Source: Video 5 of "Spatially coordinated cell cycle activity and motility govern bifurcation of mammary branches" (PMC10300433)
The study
The authors culture embryonic mouse mammary glands with their surrounding mesenchyme, image them live by confocal microscopy, and study how epithelial cells behave while branches elongate or split.

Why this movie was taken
It follows individual nuclei in one terminal branch from the set classed as elongating. Mammary buds were isolated at E13.5 and cultured for 5-6 days before imaging. The Fucci2a cell cycle reporter is expressed only in the epithelium (K14-Cre;R26R-Fucci2a-flox/wt): cyan nuclei are in M/G2/S, magenta nuclei in G1/G0; the signal is temporarily lost in mitosis. No drug treatment is stated. Single panel, 3D stacks shown as maximum intensity projections, with a pale outline that appears to be the epithelial surface rendering. An early part shows the reporter with tracks in yellow; a later part shows tracks coloured by velocity (dark/blue = min, yellow/white = max). The sequence therefore probably plays more than once. One stack every 20 min for 10 h; printed clock 00:00 to 10:00 (h:min). Scale bar 30 µm.

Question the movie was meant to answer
How do epithelial cells move within a mammary branch, and does their movement differ between cells or between places in the branch?

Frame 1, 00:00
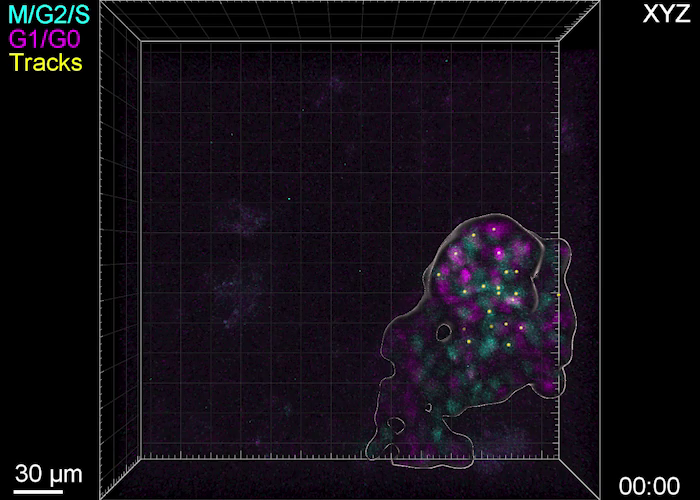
This is a terminal branch of an embryonic mouse mammary gland, a compact multilayered epithelium growing into its own mesenchyme. Outer basal cells normally rest on basement membrane and enclose inner cells, while the surrounding mesenchyme supplies growth signals. That mesenchyme is present here but unlabelled, because K14-Cre restricts Fucci2a to the epithelium. A branch could lengthen by dividing, by cells migrating toward the tip, by neighbours exchanging places, or by a combination. Following single nuclei can show how cells move and where, while Fucci2a adds each cell's cycle phase.

At the start, the branch ends in a blunt, rounded tip roughly 60–70 µm across, continuous with epithelium behind it and beside a second lobe. G1/G0 and S/G2/M nuclei are intermingled, so the cells are cycling out of step and the tip is neither uniformly proliferating nor uniformly paused. G1/G0 nuclei look somewhat commoner near the leading margin and S/G2/M nuclei commoner in the interior just behind, although the projection merges basal and inner layers, so this pattern is tentative. About twenty nuclei are marked for tracking, most of them in the tip and just behind it. No displacement exists yet, so neither speed nor direction can be judged.

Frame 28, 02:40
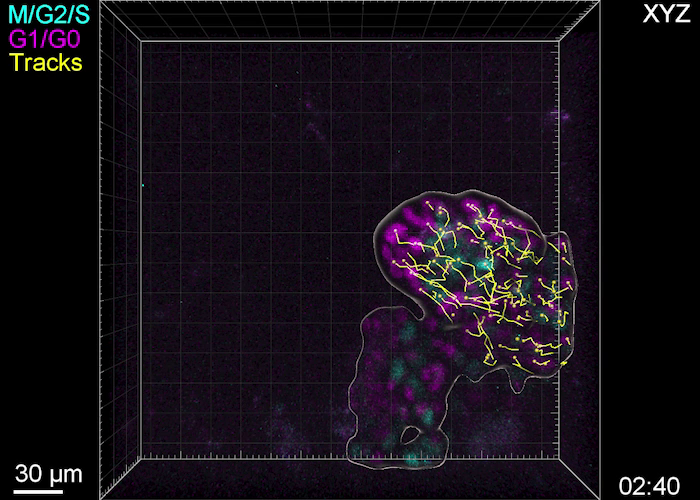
The branch is elongating, and its epithelial cells advance together while also moving individually. The tip's leading side has moved a little over 30 µm in 2 h 40 min. The untracked neighbouring lobe shifted about 17 µm the same way, whereas a faint patch in the surrounding mesenchyme hardly moved, so the two epithelia share a displacement past their mesenchyme and only about half of the tip's advance is its own. The cleft between them has deepened, making the branch more distinct. The tracked branch now appears to run back out through the edge of the imaged field, so the epithelium I first placed behind the tip belongs at least partly to that neighbour.

Nuclei along the cleft-side flank leave long, fairly straight tracks toward the tip, whereas many interior tracks zigzag and cross. Pushing by growth alone should keep neighbours moving alike, so the mixed paths suggest active motility and neighbour exchange, although overlapping depths could exaggerate crossings. The outermost 25 µm of the tip has lost much of its S/G2/M signal, whose share falls from nearly 40% to about 20%, so G1/G0 nuclei now form a rim around a core richer in S/G2/M nuclei, strengthening the earlier tentative pattern.

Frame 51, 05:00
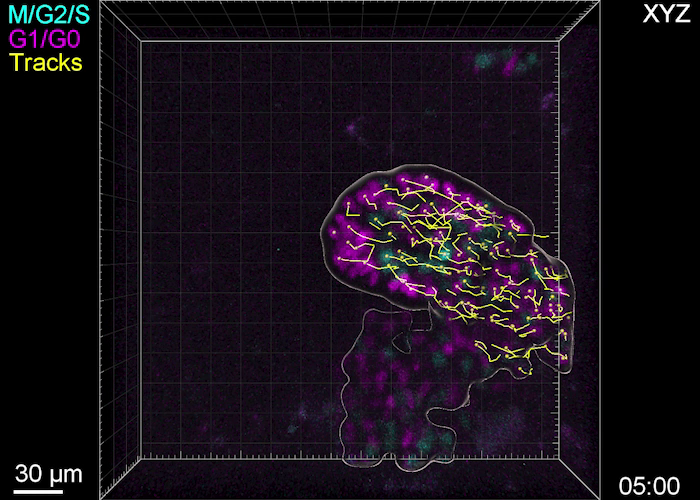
The branch keeps elongating, and more of its cells now move along its long axis. The tip gains about another 30 µm in 2 h 20 min, a little unevenly, while the neighbouring lobe shifts only about 5 µm. Displacement shared with that lobe therefore explains little of this advance.

In the head, tracks that zigzagged or ran crosswise now nearly all point tipward. Stalk tracks also lean tipward, but they stay kinked and make little net progress, so alignment is strongest toward the tip. It is still not uniform there: some tip and interior nuclei turn sharply, and a bright S/G2/M nucleus in the core advances about 25 µm, falling behind the leading margin. Unequal speeds fit cells migrating and exchanging neighbours, although stretching by growth behind them could also contribute.

The tip margin and flanks are now lined mainly by G1/G0 nuclei, with S/G2/M nuclei behind and inside. S/G2/M signal also falls in the core, the stalk and the lobe while G1/G0 signal holds, which suggests fewer cycling cells, though bleaching of that one marker could contribute. Division at the leading edge is thus unlikely to drive the advance alone; motile G1/G0 cells probably contribute.

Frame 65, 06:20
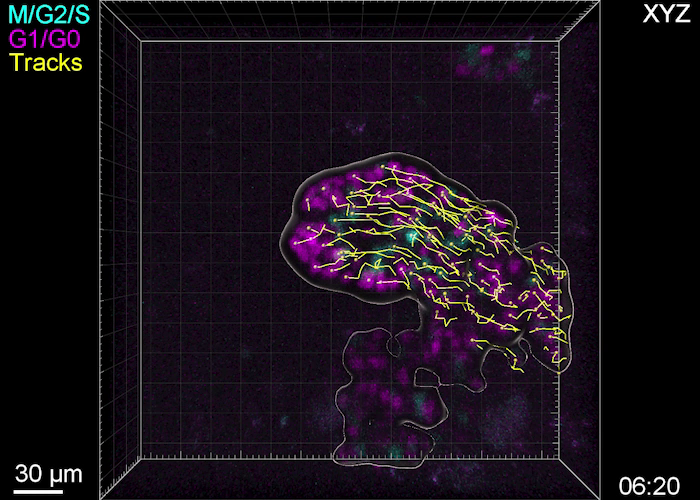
The epithelial cells now move more coherently as the branch lengthens. The tip advances about 25 µm in 80 min, faster than before, with most of the gain in the first 40 min. The neighbouring lobe shifts only slightly, and nuclei at the stalk's far end drift tipward at only a few µm/h, so this is mainly elongation. The branch surface closes at that end only because the imaged field stops there, so the end's apparent stillness says nothing; the cells do.

Core tracks that crossed at 05:00 straighten into long, roughly parallel paths toward the tip, whereas tracks at the stalk's far end remain short and kinked. Speed and directional persistence therefore seem to vary along the branch. The bright S/G2/M core nucleus that lagged earlier travels about 21 µm, nearly matching the tip, so being in S/G2/M does not prevent rapid movement.

The head does not narrow, while the stalk appears to indent behind it. Cells moving forward from the stalk could explain both, though tissue pushing could carry them too. G1/G0 nuclei still line the tip, suggesting that local division is not the main driver.

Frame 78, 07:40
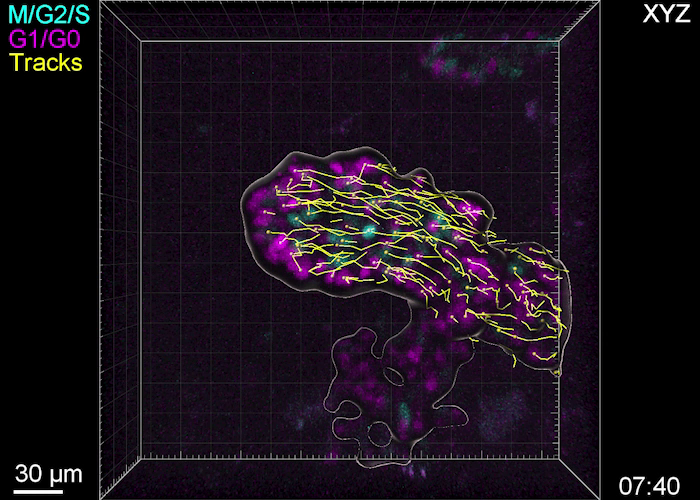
The branch keeps elongating, with its core and leading front advancing together while cells farther back move less. The tip gains about 24 µm in 80 min in fairly even steps, matching the previous interval's distance. The bright S/G2/M core nucleus covers about 26 µm and so holds its place behind the tip, whereas a bright G1/G0 nucleus on the flank near the neck advances only about 17 µm. Tracks at the stalk's far end remain shorter and more kinked.

The branch head stays about equally wide, and the indentation behind it also shifts tipward, but less than the tip, so the epithelium lengthens across much of the branch. Lengthening with this speed gradient fits neighbour exchange along the axis, though tissue pushing could contribute. Nuclei in the neighbouring lobe shift up to about 10 µm the same way, so some displacement may again be shared.

Several tip tracks hook sharply while core tracks stay straight, suggesting that cells redirect near the front, where G1/G0 nuclei still predominate.

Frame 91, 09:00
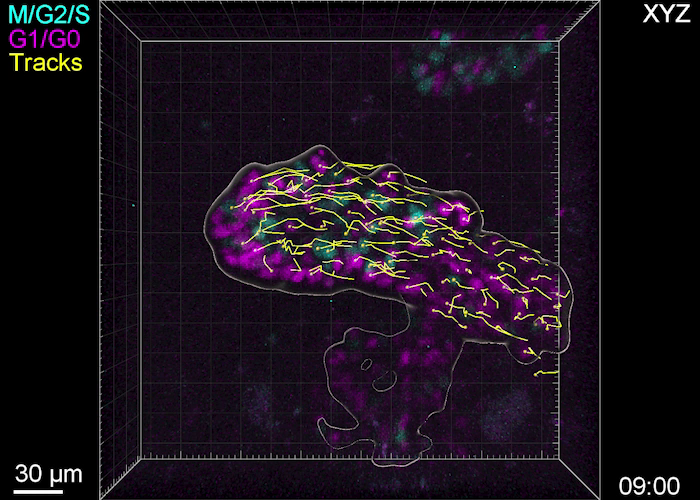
The branch still elongates, but its advance is slowing, and the core nucleus I have been following appears to enter mitosis. The bright S/G2/M nucleus advances only about 9 µm in 40 min, falling behind the tip, then its signal spreads and dims by 08:40 and is gone by 09:00. Fucci2a loss is expected in mitosis, so the cell probably divides in the core, well behind the front, though no daughters are resolved. Its pace had already halved, from roughly 25 µm/h before 07:20 to about 12 µm/h, before the signal went. That could reflect rounding for division, but one cell cannot establish it.

The tip gains about 22 µm in 80 min, from roughly 7 µm per step at first to 3–4 µm at the end, while G1/G0 nuclei on the neck flank advance only about 10 µm. The head therefore lengthens between neck and tip, and narrows in its rear half, as neighbour exchange would predict, although changing depth and passing surface bulges could contribute. A few interior nuclei zigzag beside others moving straight, which argues against uniform passive pushing. Nuclei at the stalk's far end, where the imaged field cuts the branch, move tipward more slowly than those in the head.

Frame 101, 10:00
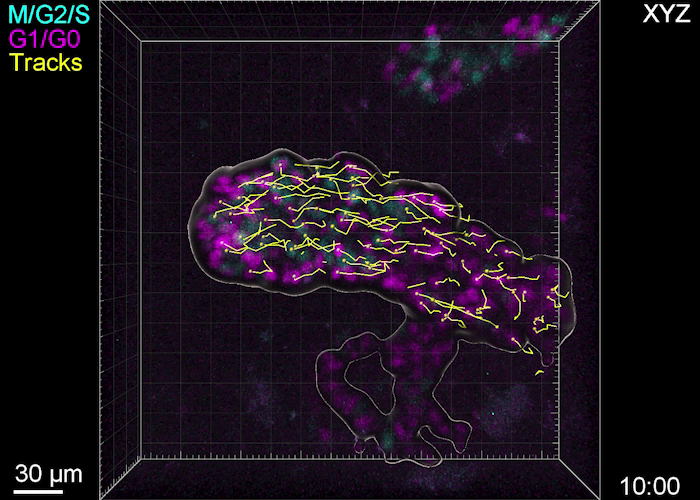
The branch is still elongating at the slower pace, about 10 µm in the hour, but the cells along its flanks now outrun the tip. G1/G0 nuclei on the outer flank, away from the cleft, travel about 17–21 µm, along with the surface bulges over them, and those on the cleft-side flank about 16 µm. Nuclei at the neck, slower earlier, advance about 14 µm. Cells behind are therefore catching up with the front, so the head no longer lengthens between neck and tip as at 09:00. Stalk nuclei lag, with short, kinked tracks near the edge of the field, so extension now lies mostly between stalk and neck.

A pulling tip alone would not explain followers faster than the front; active migration along the flanks probably contributes, though pushing from behind remains possible. A few S/G2/M nuclei now lie closer behind the front, so its G1/G0 rim is thinner than at 05:00.

A bright S/G2/M nucleus near the neck moves only about 7 µm in 40 min, then its signal drops by 10:00, again as expected in mitosis and again without visible daughters. Unlike the core nucleus, it had been about this slow since 08:20 while its neighbours also lagged, so it does not show slowing before mitosis.

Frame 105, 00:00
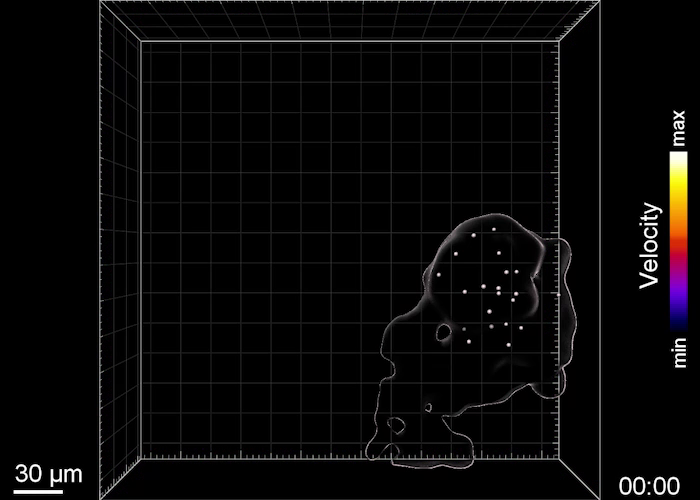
The branch is back at its starting state: the 10 h sequence restarts, so its cells have not retracted. The cells appear again as the blunt, roughly 70 µm wide tip, with about twenty tracked nuclei and no paths yet. Their white dots mark position, not top speed. This replay omits Fucci2a, so speed can be compared by place but not directly with cycle phase, and only relatively, because the scale has no numbers.

Start against end, the leading side advanced about 145 µm, averaging 15 µm/h, yet the head finished no narrower than it began. The neighbouring lobe moved about 40 µm the same way while a faint patch in the mesenchyme did not follow, so part of that advance is epithelium behind the head moving too. Lengthening without narrowing qualifies my 09:00 reading: neighbour exchange that narrows the tissue cannot alone explain it. The branch must also gain volume, probably through proliferation and through cells entering from behind, where it continues out of the field. The neighbouring epithelium ended thinner, which would fit cells leaving it, although fading signal could also shrink its rendered surface.

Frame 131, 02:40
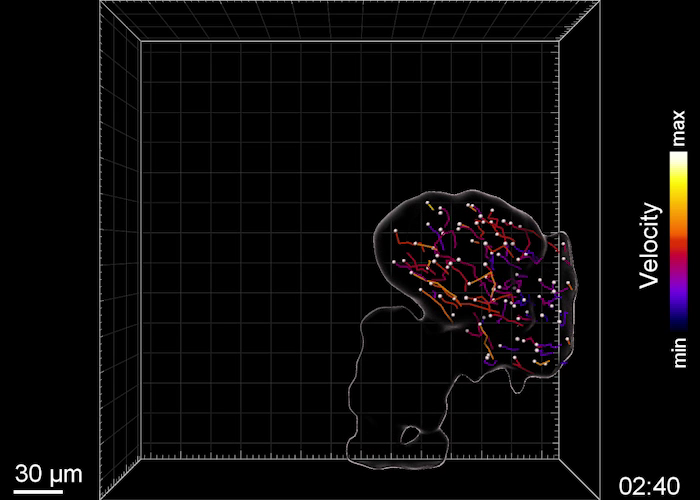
Cells in this elongating branch differ in speed both by place and from neighbour to neighbour. The fastest long paths run along the cleft-side flank and into the core, pointing toward the tip, whereas most cells at the stalk's far end are slow, with short, kinked tracks. The tip's advance also picks up, from about 15 µm over the first 100 min to 15 µm in the last hour.

Place is not the whole explanation: slow cells sit beside faster ones in the head, and a few fast ones lie in the stalk. One fast core cell zigzags, so speed does not guarantee net progress. Such local differences fit individually motile cells better than a uniform push, although pushing could add to the gradient.

Each track keeps one colour, so it probably shows that cell's average, perhaps including later movement, and cannot time the speed-up. Many more cells are now tracked than the twenty marked at the start.

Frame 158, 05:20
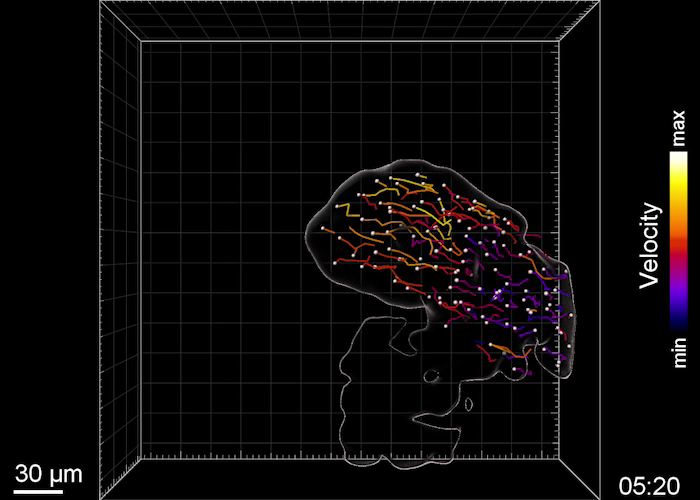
The branch's cells now separate into a fast front and a slow rear, and movement in the head lines up along the branch axis. The tip gains about 42 µm in 2 h 40 min, with roughly 15 µm of that in the last 40 min, while stalk nuclei near the edge of the field make only about 3 µm/h of net progress. They are not still: step by step they move at about 10 µm/h, against 16 µm/h in the head, but they keep turning. The rear therefore lags through poor persistence as much as low speed. Such a gradient must stretch the tissue between them, unless cells are added there.

Slow tracks that lay among fast ones in the head at 02:40 are now mostly confined behind it. Slower cells may be left behind as faster ones move forward, a form of neighbour exchange, but tracks ending or starting could give the same pattern. The fastest tracks now lie along the outer flank and in the core, not the cleft-side flank as at 02:40.

Growth pushing from a slow base would also make the tip fastest. Yet a few fast core and tip cells zigzag beside straighter-moving neighbours, and a few fast cells enter from beyond the field along the stalk's cleft side, so individual motility probably adds to the shared advance.

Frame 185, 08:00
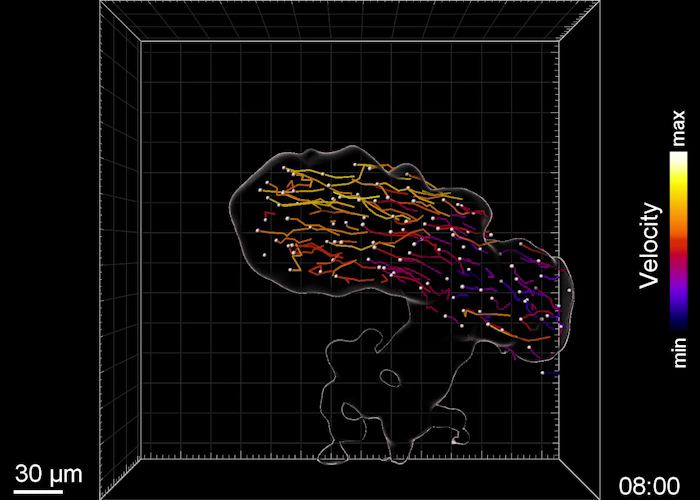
The branch keeps elongating ahead of a slow stalk, and its cells now show a graded flow: slow in the stalk, intermediate through the neck, fastest in the head. The tip gains about 47 µm in 2 h 40 min at a fairly steady pace, roughly twice as far as the neck indentation moves. Stalk nuclei also progress, now at about 5–7 µm/h with straighter paths than before, so alignment has spread back from the head. The head lengthens, yet stays about 90 µm wide, so cells probably enter or are added there. Neighbour exchange alone should narrow it.

Head tracks are now longer and more parallel, but speed also differs across the branch. Cells along the outer flank and upper core outpace those on the cleft side, and the outer shoulder fills out beside the tip. This looks like uneven advance rather than one uniform push.

A few fast cells run straight along the stalk's cleft side among slow neighbours, and some tip cells still turn sharply, supporting individual motility. The foremost rim has few tracked nuclei, so leader behaviour remains unclear.

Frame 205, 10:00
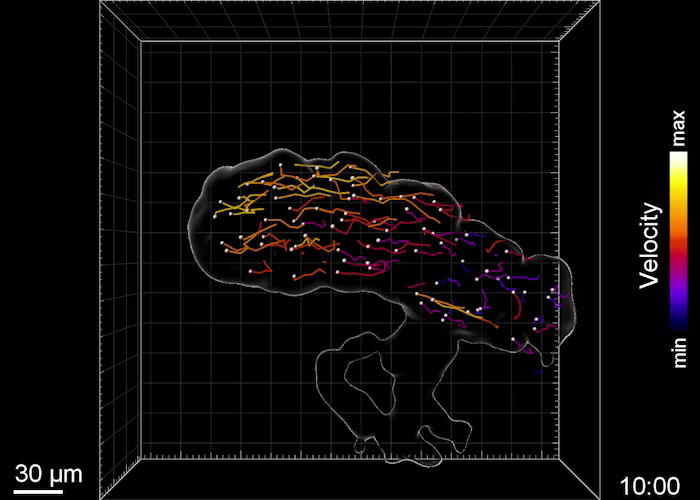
The branch ends still elongating but slowing, with its cells in a graded flow: slow in the stalk, intermediate in the rear and cleft side of the head, fastest along the outer flank up to the front. The tip gains about 15 µm in the first hour and 10 µm in the second. The outer neck indentation does the reverse, about 5 then 14 µm, and becomes shallower, so the head lengthens first, then the stretch shifts behind the neck, as in the first pass.

The strongest sign of individual motility is a small file of fast cells on the stalk's cleft side. Its lead cell travels about 30 µm into the neck, farther than the tip, past slow, kinked neighbours. Pushing alone would not single out these cells, which could help supply the head, though none is seen entering it.

The head's widest part stays just under 90 µm, while its foremost part tapers slightly and surface bulges move along its outer flank. Without overall narrowing, added cells must account for much of the lengthening, with neighbour exchange a probable partner. Fewer stalk cells are tracked now, which need not mean they left.

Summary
A mammary branch lengthens by adding cells while those already present move and rearrange. Known from other work, embryonic mammary branches are solid, and blocking proliferation does not prevent branch points although new cells are needed for growth (PMC10959526); in pubertal-type mammary tissue, elongation uses collective migration and intercalation between layers (PMC10112963). Basement membrane and mesenchyme are not labelled here.

From a blunt tip about 70 µm wide at 00:00, this branch advanced about 145 µm in 10 h. Its base is out of view: the field cuts the stalk, where cells drift tipward at a few µm/h and some enter. Early paths were mixed, some straight and others zigzagging or crossing at 02:40. Movement then aligned with the axis, first in the head, then farther back. The advance rose from about 12 µm/h to about 18 µm/h between 05:00 and 07:40, then fell to about 10 µm/h in the last hour, when flank cells outran the tip.

The head widened to about 90 µm, so narrowing by neighbour exchange cannot alone explain the lengthening. Proliferation and cell entry from behind probably supplied volume. G1/G0 cells lined the front around a core richer in S/G2/M cells, so division at the edge is unlikely to drive the advance alone.

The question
The movie answers this partly. It clearly shows that cell movement differs by place and between cells. Cells advance together toward the tip, fastest in the head and along its outer flank and slowest in the stalk (velocity pass, 10:00). Around 05:20, stalk cells still took steps of about 10 µm/h against 16 µm/h in the head but made only about 3 µm/h of net progress, so persistence differs as well as speed. At 02:40, slow cells lie beside fast ones, and at 10:00 a fast file passes slow stalk neighbours. Straight and zigzagging paths coexist, so individual motility probably adds to the shared flow.

What drives the movement stays open: growth from a slow base would also make the tip fastest, and the neighbouring lobe shifted about 40 µm the same way. Projection can exaggerate crossings and hides movement in depth, drawn tracks cover only about the last 100 min, and changing sets of tracks blur comparisons. This is one branch, without splitting branches for comparison.

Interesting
1. A bright S/G2/M core nucleus slowed from about 25 to 12 µm/h, then lost its signal between 08:20 and 09:00. Cells may stop migrating as they enter mitosis. A second, near the neck, lost its signal by 10:00 but had been slow since 08:20, like its neighbours. Confidence is low: one supporting nucleus, no daughters resolved. Faster imaging with a histone and membrane marker would test it.

2. S/G2/M signal fell throughout the epithelium by 05:00–06:20 while G1/G0 signal held. It then partly recovered in the head but kept falling in the stalk, which was mostly G1/G0 by 10:00. Proliferation may become confined to the head, or cycling cells may move there. Confidence is moderate for the pattern, since bleaching or depth alone would not favour recovery in the head, and low for its cause. EdU pulses with photoconverted stalk cells would separate these; depth-corrected counts would exclude fading.

3. The branch grew asymmetrically: its outer-flank cells had the highest average speeds at 10:00, although the cleft-side flank was almost as fast in the last hour. Another epithelium entered the field on the outer side, about 50 µm away. Local mesenchymal cues or signals between branches could bias speed. Confidence is moderate for the asymmetry, very low for any link. Removing the neighbour, or placing a growth-factor bead on one flank, would test it.

